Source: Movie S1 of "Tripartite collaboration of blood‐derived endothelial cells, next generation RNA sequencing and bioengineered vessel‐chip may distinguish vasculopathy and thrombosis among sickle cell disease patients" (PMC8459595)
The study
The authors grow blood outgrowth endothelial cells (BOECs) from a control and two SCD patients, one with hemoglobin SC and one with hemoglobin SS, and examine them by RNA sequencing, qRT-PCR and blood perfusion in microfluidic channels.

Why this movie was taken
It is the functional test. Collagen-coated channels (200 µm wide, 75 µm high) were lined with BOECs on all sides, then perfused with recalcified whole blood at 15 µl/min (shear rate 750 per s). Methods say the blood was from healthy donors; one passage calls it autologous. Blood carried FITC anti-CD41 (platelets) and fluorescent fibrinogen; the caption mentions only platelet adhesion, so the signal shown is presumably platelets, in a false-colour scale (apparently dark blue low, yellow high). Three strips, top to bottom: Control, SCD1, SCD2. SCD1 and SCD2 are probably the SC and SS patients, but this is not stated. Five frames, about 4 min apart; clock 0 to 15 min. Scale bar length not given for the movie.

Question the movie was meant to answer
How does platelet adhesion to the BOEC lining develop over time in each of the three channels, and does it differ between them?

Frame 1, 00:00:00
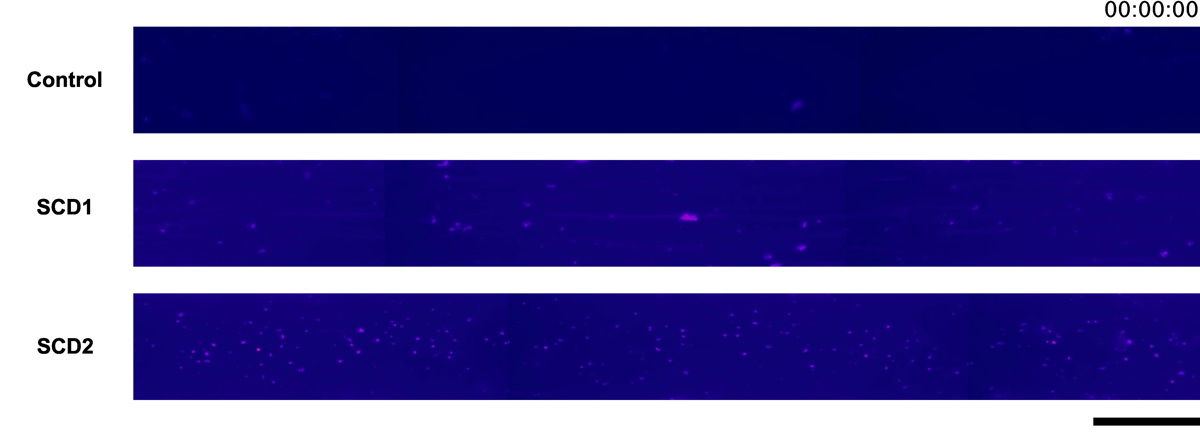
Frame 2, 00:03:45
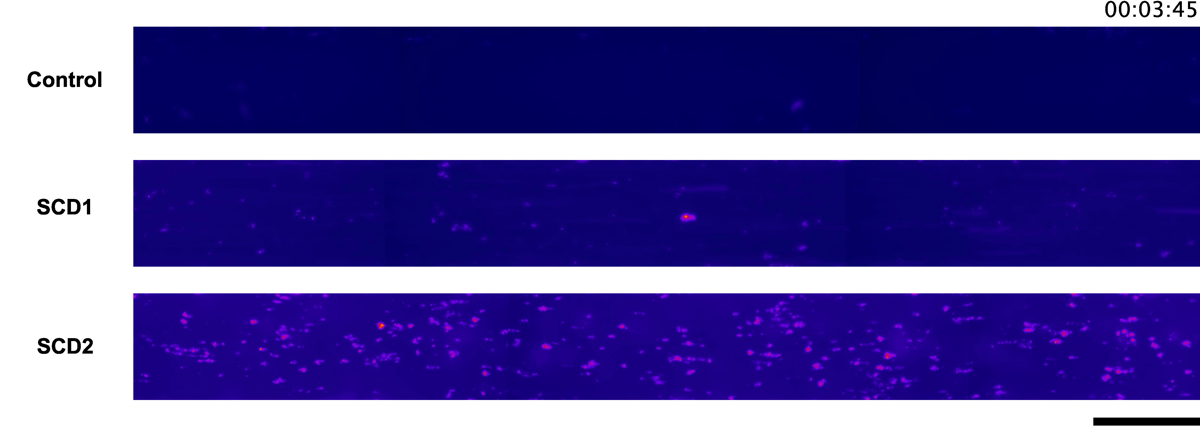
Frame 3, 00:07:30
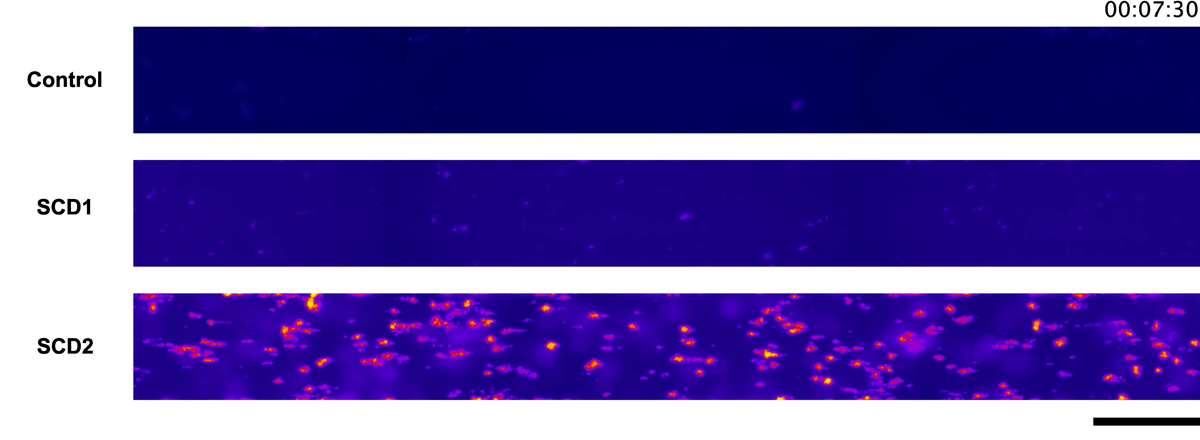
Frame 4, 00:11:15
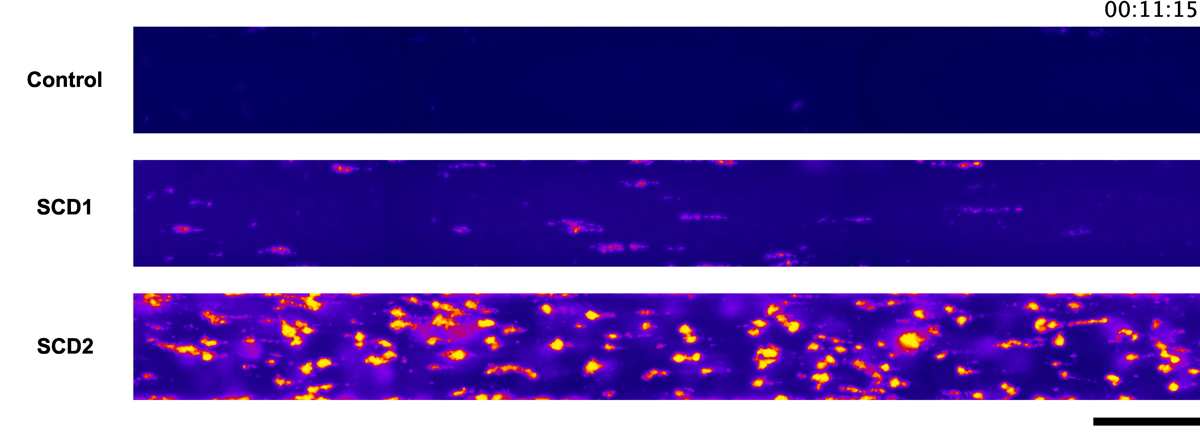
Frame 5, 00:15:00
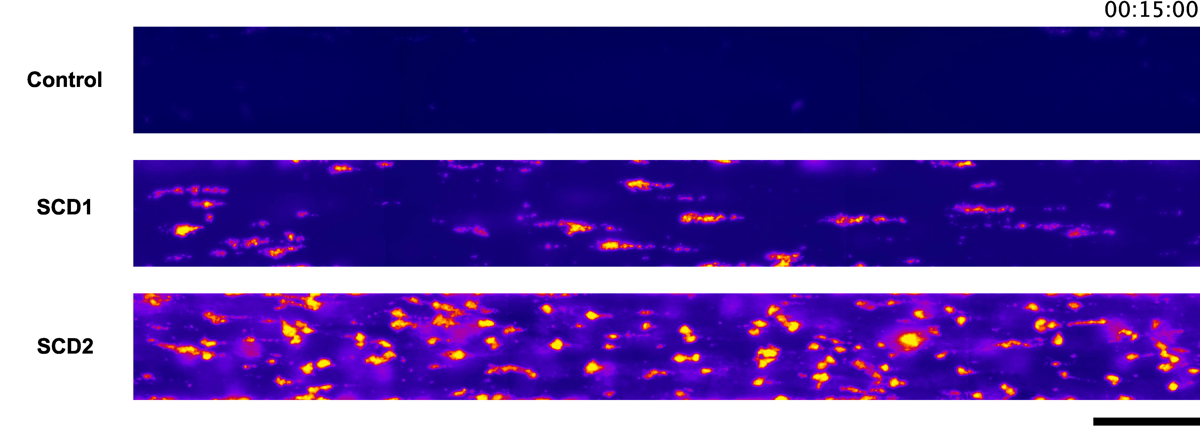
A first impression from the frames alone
Faded early platelet deposits mark where SCD1 thrombi later form. Seen: SCD1 carries faint deposits from clock zero. Most dim by 7:30, and the brightest cluster loses most of its signal. At 11:15 and 15:00 bright aggregates rise mainly at these sites or just downstream of them. The earlier notes put about three quarters of the 11:15 aggregates there, well above chance. One site formed during the movie: a few new spots at 3:45 become a faint flow-aligned row at 7:30, a single spot at 11:15 and an aggregate at 15:00. Net platelet loss therefore does not erase the site. Inference: a residual platelet, von Willebrand factor (VWF), fibrin or exposed collagen keeps the patch primed until a second signal such as thrombin arrives. The background treats adhesion as an amount and does not predict this spatial memory.

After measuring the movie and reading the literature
Late clots grow from leftover early platelet specks
In one vessel-chip lined with cells from a sickle-disease patient, about half of the late platelet clumps (16 to 20 of 35) start, at their left and probably upstream end, on platelet specks present minutes earlier, and spots whose early speck had vanished gave no detectable excess of clumps.

What cannot be tested comes first. The movie has five frames, one channel per donor and no VWF, collagen or junction stain, so it cannot show why a site is favoured. Flow direction is inferred from the tails.

The observation stands. In SCD1, early spots fall to a median 0.58 of their starting signal by 7:30, and the bright mid-channel cluster drops from 5330 to 1360 before rising to 15370. Spots do not widen and background does not fall, so defocus or lower exposure is unlikely to be the whole story. Persistent spots recover a little, however, so some dimming may be optical.

Aggregates were scored only where signal exceeded everything in frames 1-3, and spots were slid along the channel as a null. At 15:00, left tips of 16-20 of 35 aggregates lie on early spots, against 3-5 by chance; right ends are at chance. Spots from SCD2 do not predict SCD1 sites. SCD2 itself shows a weaker version, 41 of 92 against 23.5. Control grows no aggregates. The claimed three quarters needs a generous window, and 11 of 35 late aggregates start where no ordinary early spot was seen.

The interpretation is partly supported. The first reader listed a residual platelet among the things that could keep a site primed, and a visible remnant does mark growth: 24 of 54 sites with any remnant at 7:30 bear a tip, against 2 of 23 emptied sites, where chance gives 1.9. The example site keeps a visible deposit throughout. A hidden memory after full clearance has no support. But the contrast weakens to p=0.08 with a stricter growth cut-off, neighbouring spots can share a tip, and only one to seven emptied sites held signal in both early frames, so clearance of firm deposits is barely sampled. Brightness and residual fraction did not predict growth. Sticky endothelium beneath the remnant, residual VWF or collagen, and a thrombin trigger all remain untested.

All four figures and the supplement were examined. Only Figure 3 shows this experiment; it gives stills, coverage and the comet shape, not the link between early and late sites. Unstable adhesion followed by downstream growth, and priming by adhered platelets, are known. What is new is a site-by-site count in one patient-cell channel: real, modest, and worth repeating with fast tracking and stains.

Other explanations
1. Fixed adhesive patch (VWF-rich cell, gap exposing collagen, dead cell) holds the remnant and catches new platelets. For: VWF and tissue factor are raised in SCD-SS BOECs, less clearly in SC (Figure 3a); dim sites also seed, 5/12. Against: emptied sites are at chance, 2/23, though many were seen in one early frame only and may never have been firm. About 0.35; the movie cannot separate it from nucleation by the remnant.
2. Hidden memory after complete platelet loss. Against: 2/23 vs chance 1.9 in SCD1; 1/18 vs 3.9 in SCD2. Weakly tested: only 1 (strict position match) to 7 (looser match) of the 23 emptied SCD1 sites held signal in both early frames. About 0.05.
3. Focus, exposure or bleaching makes the fading. For: persistent spots partly recover and moving streaks vanish at 7:30. Against: no widening, background rises, individual changes run from near-total loss to brightening. About 0.2 as a main cause of fading; it would not create the site match, which scores growth above the maximum of frames 1-3.
4. Chance or a shared cross-channel pattern. Rejected by sliding null, right-end and SCD2-spot controls. Below 0.01.

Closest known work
Nearest opened: PMC6763557 (review, passages read), which describes, citing Nesbitt 2009, labile VWF-GPIb tethering, transient aggregates and stabilised growth in the slower zone downstream of a constriction. Same: unstable early adhesion, then downstream growth. Differs: shear gradients and stenosis; no patient endothelium, no site-by-site fate.
PMC7368055 (passages read): adhered platelets prime later thrombus contraction and fibrin formation under flow. Same: early adhesion sets up a later phase. Differs: sites imposed by coated microspots.
PMC8652131 (passages read): VWF strings anchored on endothelium recruit platelets in flow; no site persistence.
PMC8459595 (source, passages read): same data, final coverage and comets.
PMC7911484 (keyword search only): recalcified blood on inflamed endothelium; nothing relevant returned.
PMC12960359 (abstract only): platelet aggregation dynamics on collagen and VWF.
Left as new: only the site-by-site count on patient BOECs (16-20/35 tips; remnant 24/54 vs emptied 2/23). None of my nine searches, limited to titles and abstracts, returned it.

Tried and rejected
Drift (none). Refocusing counted as growth (removed by scoring over the maximum of frames 1-3). Side-wall distance and clustering (kept by the null). SCD2 spots as predictors (no enrichment). Early brightness and residual fraction as predictors (p=0.32, 0.29). Brightness matching: emptied vs remnant sites 1/11 vs 3/10, 0/7 vs 7/10, 1/5 vs 14/34 at 15:00, but 0/7 vs 2/10 in the middle bin with stricter growth, so numbers are small. Cut-off for 'gone' varied: p 0.003-0.05 at 15:00, 0.08-0.17 with stricter growth. Strict two-frame matching leaves 1 emptied site, so the contrast gives p=1 there. SCD2 gone-vs-kept p=0.003, but 0.24 with stricter growth.

